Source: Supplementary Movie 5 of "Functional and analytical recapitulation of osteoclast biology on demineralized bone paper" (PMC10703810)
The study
The authors grow primary mouse osteoblasts (bone-forming cells) with bone marrow monocytes, the precursors of multinucleated bone-resorbing osteoclasts, on demineralized bone paper (DBP, a 20 µm slice of bovine bone collagen matrix) or on tissue culture plastic (TCP), and follow the cells by live imaging.

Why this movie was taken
The cocultures were first stimulated for 6 days with vitamin D3 and prostaglandin E2, which were then withdrawn; the movie follows the withdrawal period. Red is DsRed, in osteoblasts; green is eGFP, in the monocyte/osteoclast lineage. Left panel: TCP (labelled). Right panel: DBP (from the caption; not labelled in the frames seen). Time-lapse fluorescence, 10× objective, in an incubator. Each panel has its own clock (hh:mm), both starting at 00:00; in the last frame they read 19:00 (left) and 43:00 (right). It is not stated whether 00:00 is the exact moment of withdrawal. The interval between images is not stated. Scale bars 200 µm.

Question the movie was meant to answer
What happens to the green and red cells on each surface after the stimulation is removed, and does it differ between the two surfaces?

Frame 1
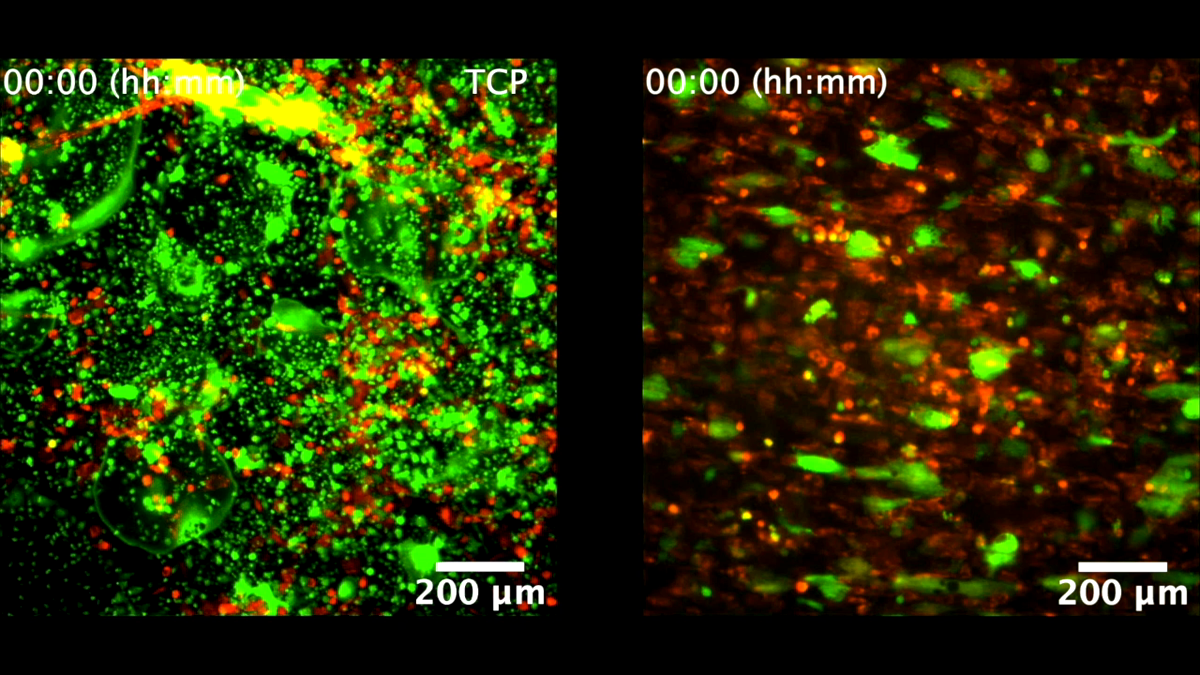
The system is a miniature bone-remodelling unit. In other work, vitamin D3 and prostaglandin E2 make osteoblasts raise RANKL and M-CSF and slightly lower the RANKL decoy, osteoprotegerin [PMC5510865]; RANKL, with M-CSF, drives monocytes to fuse into multinucleated osteoclasts, and mouse osteoclasts deprived of these cytokines die by apoptosis [PMC2688211]. Withdrawal should therefore remove a survival signal, and the movie asks whether osteoclasts then die, break up or persist, whether osteoblasts recover, and whether the bone matrix changes the outcome.

The two cultures already differ. On plastic, eGFP cells have spread into huge, thin discs roughly 300 µm across with brighter rims, as expected of fused osteoclasts whose actin and adhesions concentrate at the edge; nuclei are not labelled, so fusion is inferred from size. Countless small eGFP bodies surround them, probably a mix of unfused precursors and cell fragments. DsRed osteoblasts are patchy and often rounded, leaving much of the surface without them, and a dense mass carrying both signals may be a retracted piece of the cell layer.

On DBP, DsRed osteoblasts form a more continuous, elongated layer sharing one axis, probably guided by the collagen lamellae. The eGFP cells among them are thick and well separated, the larger ones about 60 to 190 µm long and half of them under 100 µm: these are plausibly osteoclasts, the smaller bodies precursors.

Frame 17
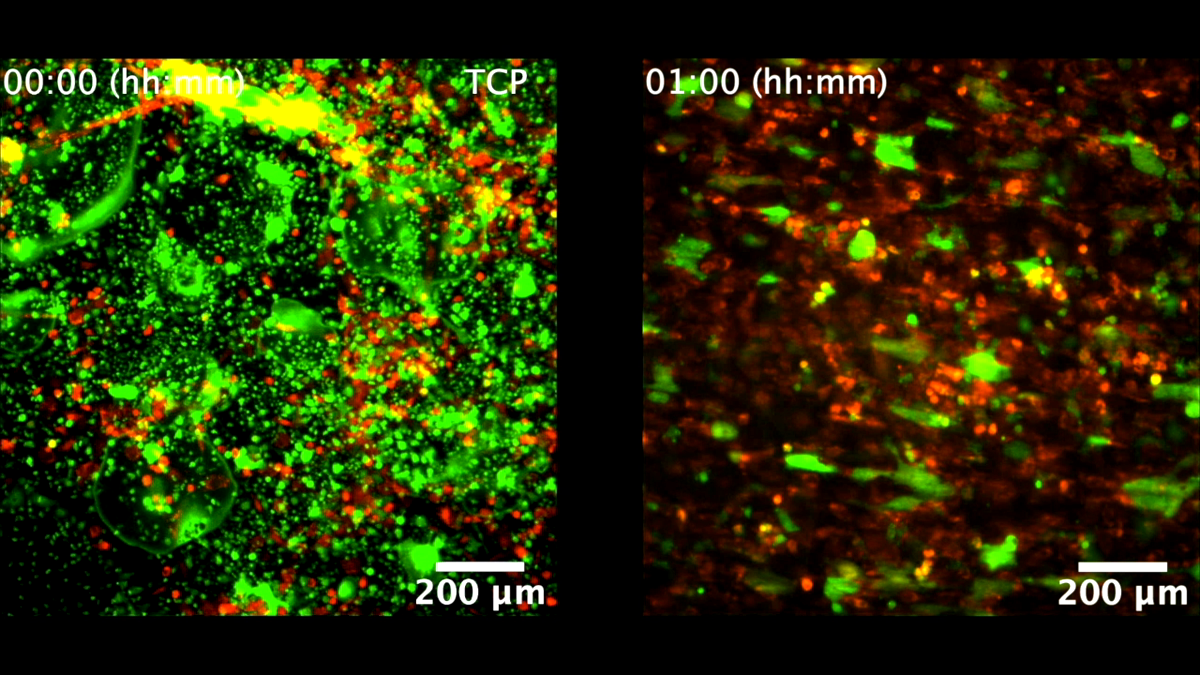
On DBP, the eGFP cells remodel their edges within one hour while mostly holding their positions, as live, adherent cells do. The large central cell goes from rounded to angular with pointed corners. Fainter neighbours draw out along the osteoblast axis, probably because actin-driven protrusions follow the collagen or the aligned cells, although slightly sharper focus may exaggerate their outlines.

Turnover is also visible. One small, compact eGFP cell is replaced by a cluster of round bodies carrying both signals, which suggests apoptotic fragmentation. A similar cluster now abuts another eGFP cell that persists. This could be DsRed osteoblast debris being engulfed, since monocyte-lineage cells are phagocytic, or simply overlapping or dying cells. Most larger eGFP cells survive, so there is no general osteoclast collapse yet.

The TCP clock and image have not advanced, so its unchanged cells do not show stability and the surfaces cannot yet be compared over time.

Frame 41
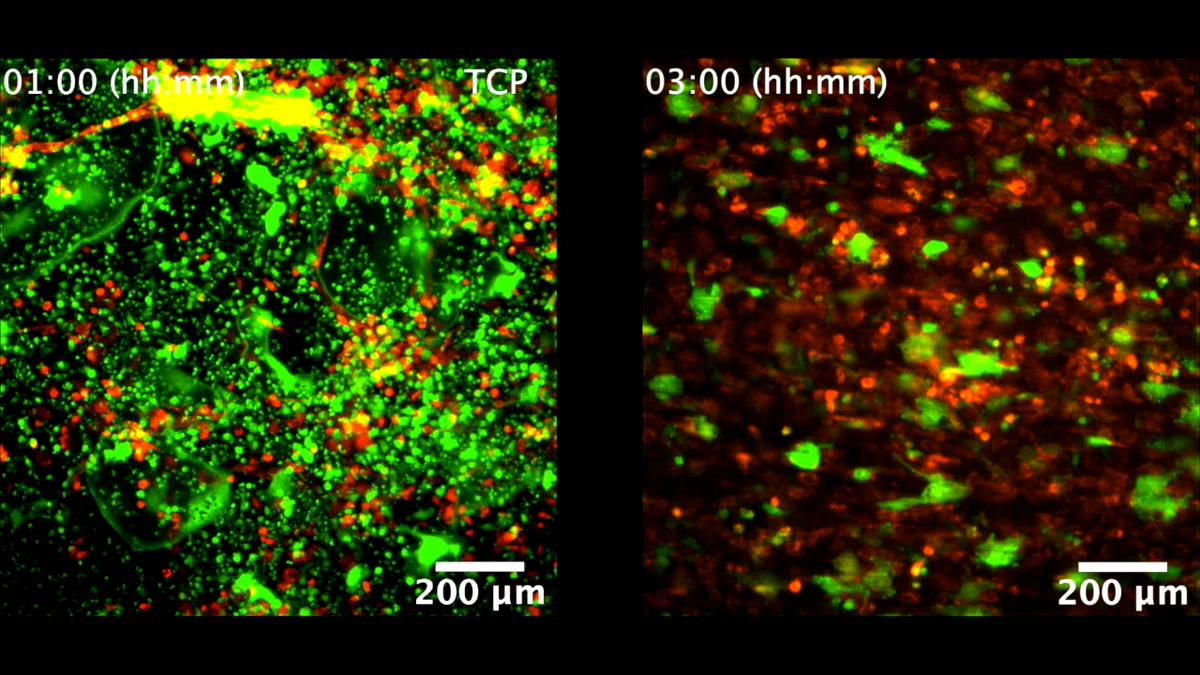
The osteoclasts on plastic are still active during this first recorded hour, with no general collapse. The giant eGFP disc at the upper left pushes its edge outward by tens of micrometres as its bright rim thins, probably because actin and adhesions are reorganizing to spread the cell. The lower disc survives but becomes less round. Between them, a ring-shaped eGFP cell is gone, and a fan-shaped one is replaced by a curved edge with a thick tail, which suggests retraction or migration. The dense two-signal mass does not shrink, and the taut DsRed strand at its side was already there, so a contracting osteoblast sheet remains only a guess.

On DBP, over two hours, most eGFP cells persist and change shape in both directions: the central cell elongates, while a lower, elongated one rounds up. The earlier drawing-out was therefore not a lasting trend. The cluster of apparent apoptotic bodies has vanished, perhaps engulfed or detached. Sustained osteoblast signals could still support survival, though neither surface tests this directly.

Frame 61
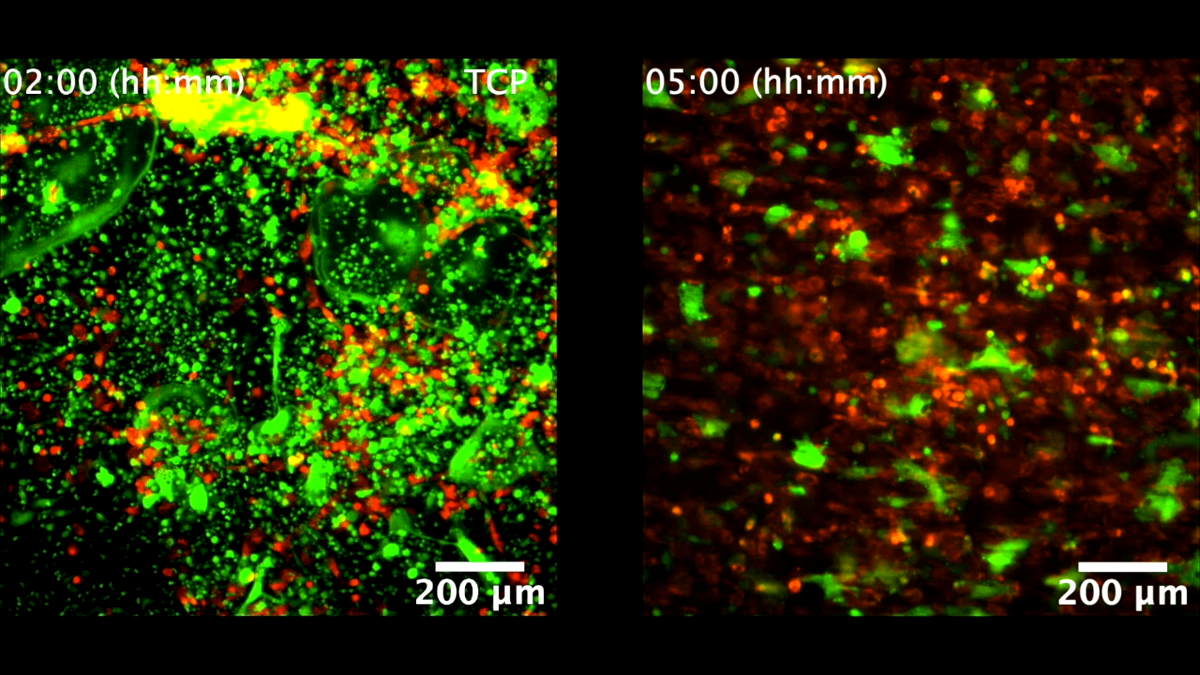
Osteoclasts on plastic now meet opposite fates within one hour, so loss of the stimulus, if it is acting, does not hit them in step. The lower giant disc has lost its outline, leaving compact eGFP bodies in its place, which suggests retraction with detachment or fragmentation; just above it, a separate thin cell now shows a curved eGFP edge. The upper-left disc instead persists with a broader, brighter rim. Right of centre, a second disc gains concentric rim lines, probably from reorganized actin and adhesions at its edge. Next to it, a thin area bordered by an angular eGFP body an hour ago is now a rimmed disc without that body, as expected if one cell spread its gathered cytoplasm; fusion is not seen. A DsRed osteoblast process lies between the two discs. The curved cell with a thick tail gives way to a thin strand ending in a compact body, resembling a retraction fibre.

On DBP, most eGFP cells stay compact and in place over two hours while reshaping: the central cell becomes triangular, the lower cell that had rounded stays compact, and an irregular cell near it contracts, then thins into streaks. One eGFP cell stays pressed against the two-signal cluster, still compatible with engulfment.

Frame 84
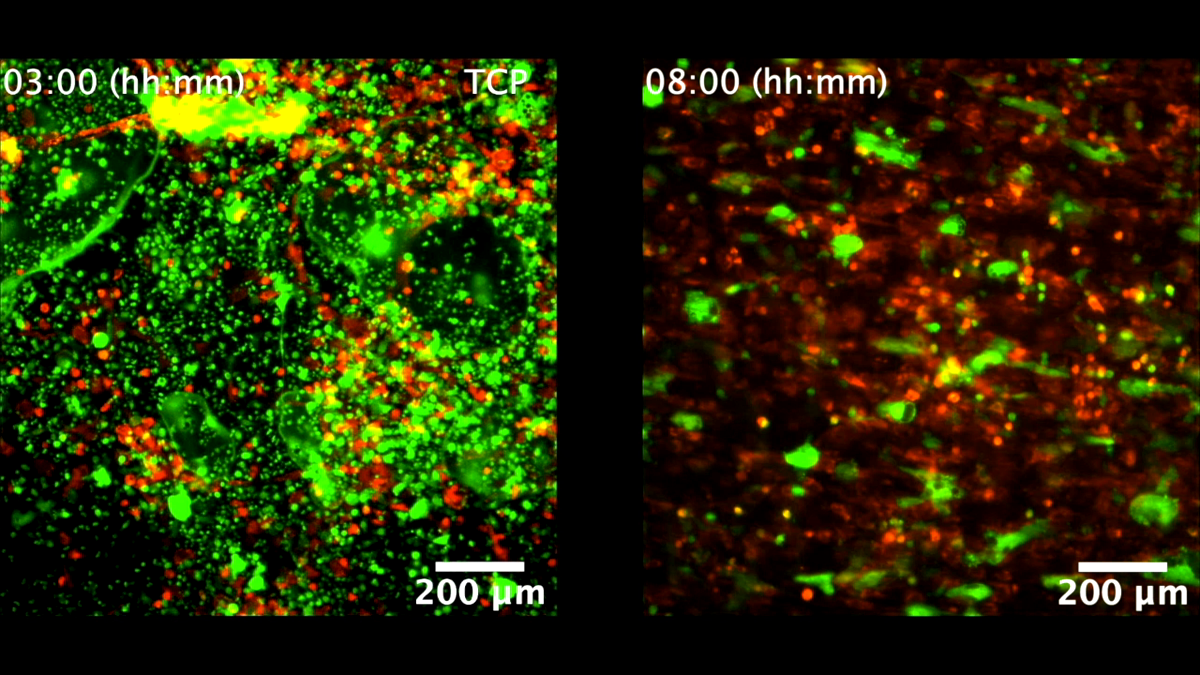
Osteoclasts on plastic are still building large, thin bodies while neighbours retract, so spreading capacity survives in this culture. The newer disc right of centre widens to roughly 280 µm within one hour, and few small eGFP bodies remain across its upper half. It may have pushed them aside or engulfed them; fusion is possible but not seen. The disc touching it dims at its rim as its eGFP gathers into one bright central mass, probably because edge adhesions are failing and cytoplasm is drawing inward. The upper-left disc keeps a bright, narrow edge band. The lower disc does not re-form: compact eGFP bodies still lie where it was, as expected of a cell that retracted or broke up. The smaller disc now outlined just above them sits where the separate thin cell showed its curved edge an hour ago, so it is more likely that neighbour spreading than the lost cell returning.

On DBP, over three hours, eGFP cells remain compact and numerous. Several, including the central one, lengthen, many near the osteoblast axis, while a ragged one near the lower right rounds up. The two-signal cluster has dispersed beside a now oval eGFP cell, consistent with clearance but not proof of engulfment.

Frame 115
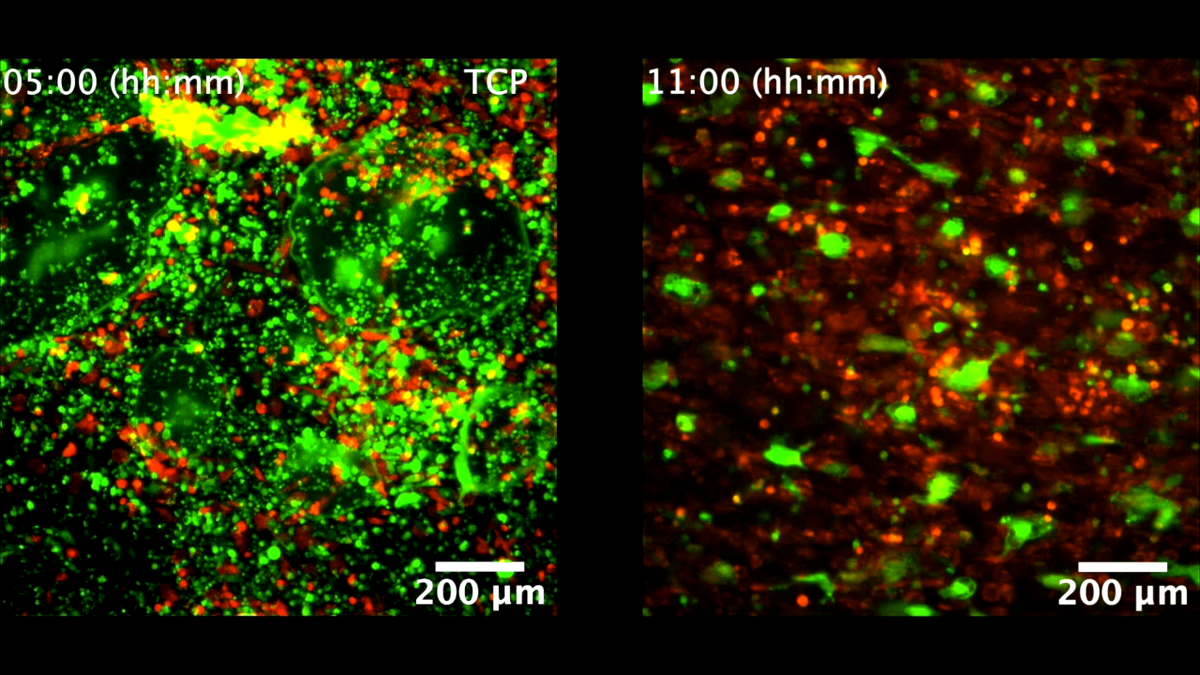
Osteoclasts on plastic are enlarging, probably by fusion. The two touching discs right of centre now lie within one continuous eGFP rim roughly 550 µm across; no eGFP border is left between them after two hours, although a DsRed osteoblast process still lies along the old boundary, and two central masses remain apart, as expected if cytoplasm joined before its contents mixed. Overlap is possible without a membrane or nuclear marker. My reading of failing adhesions in the dimmer disc now looks wrong, since its outer edge stayed spread. The upper-left disc also advances its edge as the thick band thins. The smaller disc at the lower left contracts to a compact bright body by 04:00 and a thin disc occupies its place by 05:00, so rounding here is apparently reversible rather than death.

On DBP, eGFP cells stay small and numerous. An upper one compacts, stretches, then becomes two bodies joined by a thin bridge: perhaps beginning fission, perhaps just a stretched cell or two cells in contact. The central cell gathers into a brighter, thicker body. Neither surface shows general osteoclast loss.

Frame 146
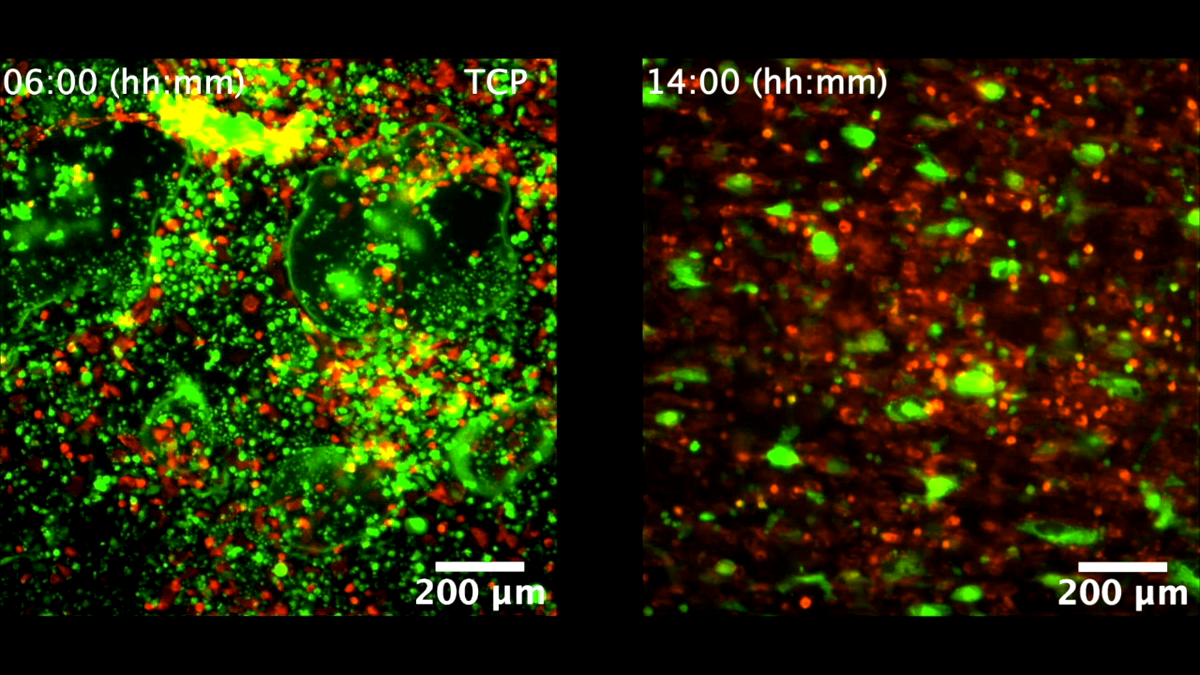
An osteoclast-like cell on DBP has now come apart, the strongest sign so far of fission. The upper eGFP pair, derived from one stretched body, is still joined by a thread at 12:00; by 13:00 the thread is gone, and both compact pieces, each roughly 75 µm, persist at 14:00. Together they keep most of the parent's eGFP, so little was shed. In mice stimulated with RANKL, osteoclasts split into smaller motile "osteomorphs" [PMC7938889], and in a companion movie of these cocultures after withdrawal, with nuclei stained, a multinucleated cell stretches, thins to a thread and separates over about four hours. That could be happening here, though without nuclei or a membrane marker two cells losing contact is possible. Other eGFP cells keep reshaping, including a lower-right one that stretches along the osteoblast axis.

On plastic, the opposite process, fusion, gains support: the joined disc has one continuous, brighter rim, still notched near the old boundary, and its internal masses lie slightly closer, about 190 µm apart. The upper-left disc pulls its lower edge back by tens of micrometres, reversing its advance. The smaller disc below shrinks into a bright-capped ring around DsRed bodies, perhaps engulfing them or merely overlapping, while the angular cell nearby is replaced by a thin disc, suggesting spreading.

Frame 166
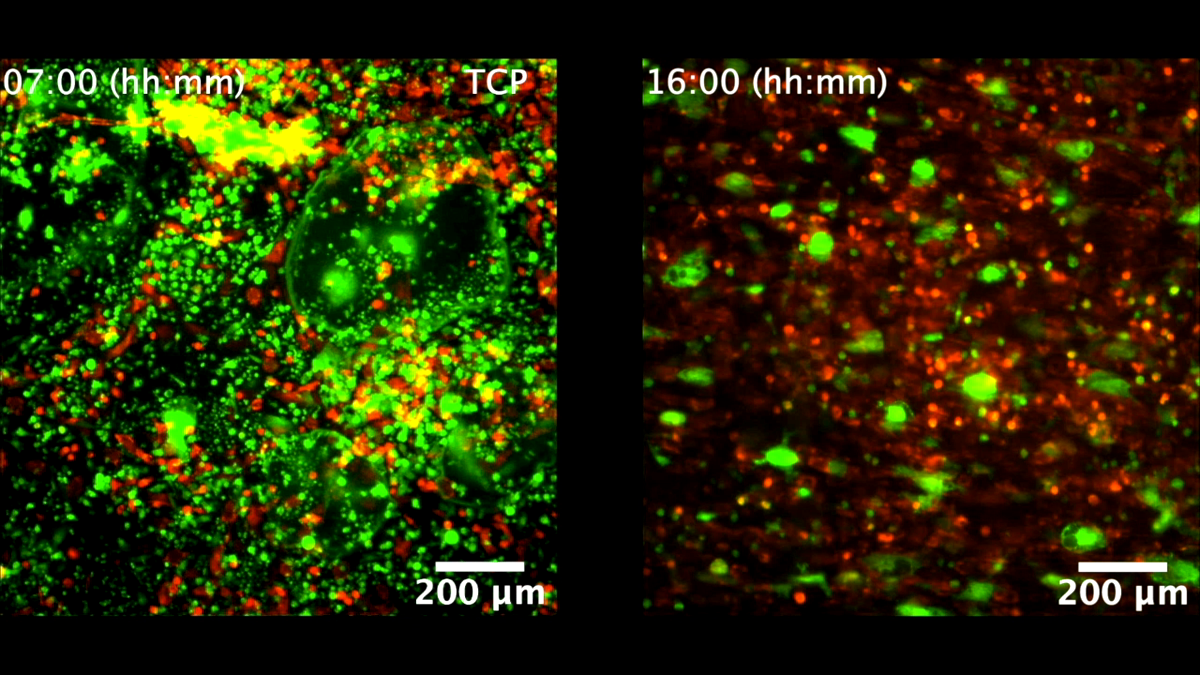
The large osteoclasts on plastic are starting to lose spread area, and unevenly. Within one hour the upper-left disc loses its crisp rim: its edge withdraws inward and turns diffuse, its broad internal mass is gone, and small eGFP bodies remain inside. Its peripheral actin and adhesions have probably disassembled, leading to retraction or fragmentation, though earlier recoveries warn against calling it dead. The ring-shaped cell below collapses into one bright mass without enclosing the DsRed bodies, which weakens my suggestion of engulfment. The disc near the right edge fades to a smear. The joined disc stays spread, its two masses compact but still separate, so any fusion has not fully mixed its contents.

On DBP, eGFP cells mostly round up rather than vanish. One piece of the split cell branches at 15:00 and rounds by 16:00 while its partner persists, so both survive separation. The central cell also rounds, and the stretched lower-right cell shortens around a bright core. Dark holes in the large leftmost cell may be vacuoles.

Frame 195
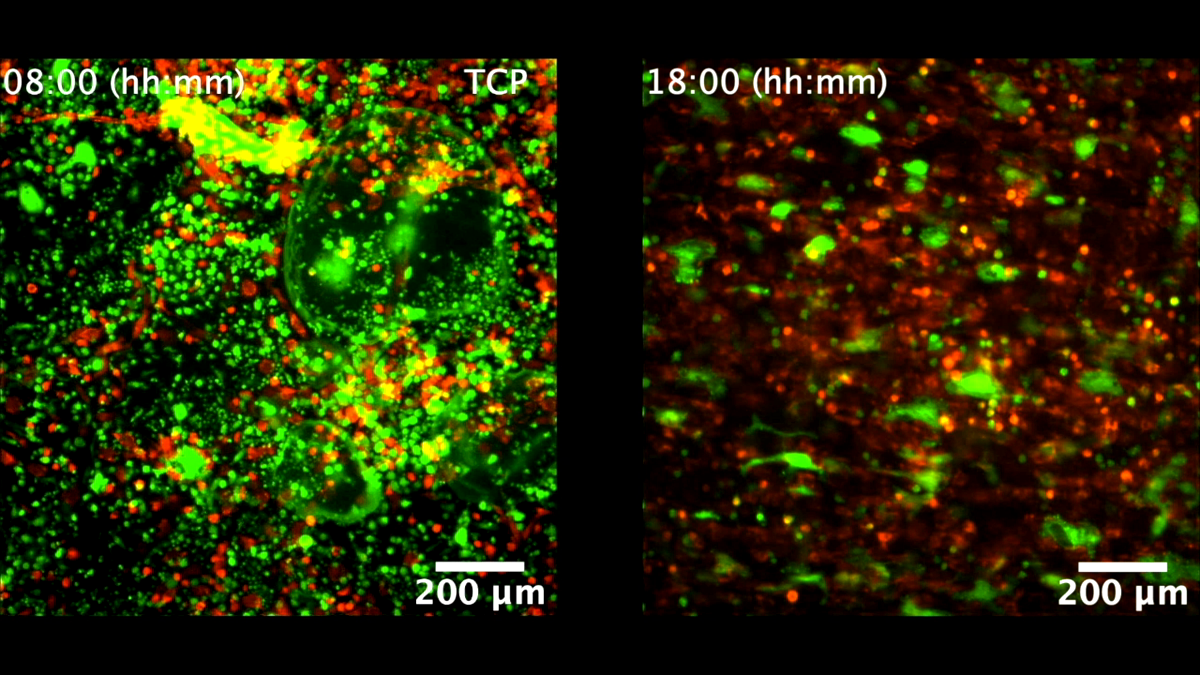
The osteoclasts on DBP spread again over these two hours, so the earlier rounding was reversible rather than a step toward death. The lower rounded cell branches by 17:00, then lengthens along the osteoblast axis with thin processes, probably through renewed actin protrusion and adhesion. The central cell becomes triangular, then elongated, and both pieces of the split cell persist. An upper eGFP cell acquires overlapping DsRed signal, compatible with uptake of osteoblast material or mere contact.

On plastic, within one hour, the upper-left disc loses its last traceable edge, leaving compact eGFP bodies. That fits retraction or breakup, though death is not established. The joined disc stays spread with a layered rim, but its right-hand mass stretches into a band in line with the DsRed process that has lain along the old boundary since before the discs joined. No eGFP rim follows that line, so the disc looks divided by an osteoblast rather than by a cell border; fusion stays likely but unproven. Below it, the smaller disc becomes a thick-edged ring, while the bright collapsed mass persists, so loss remains uneven.

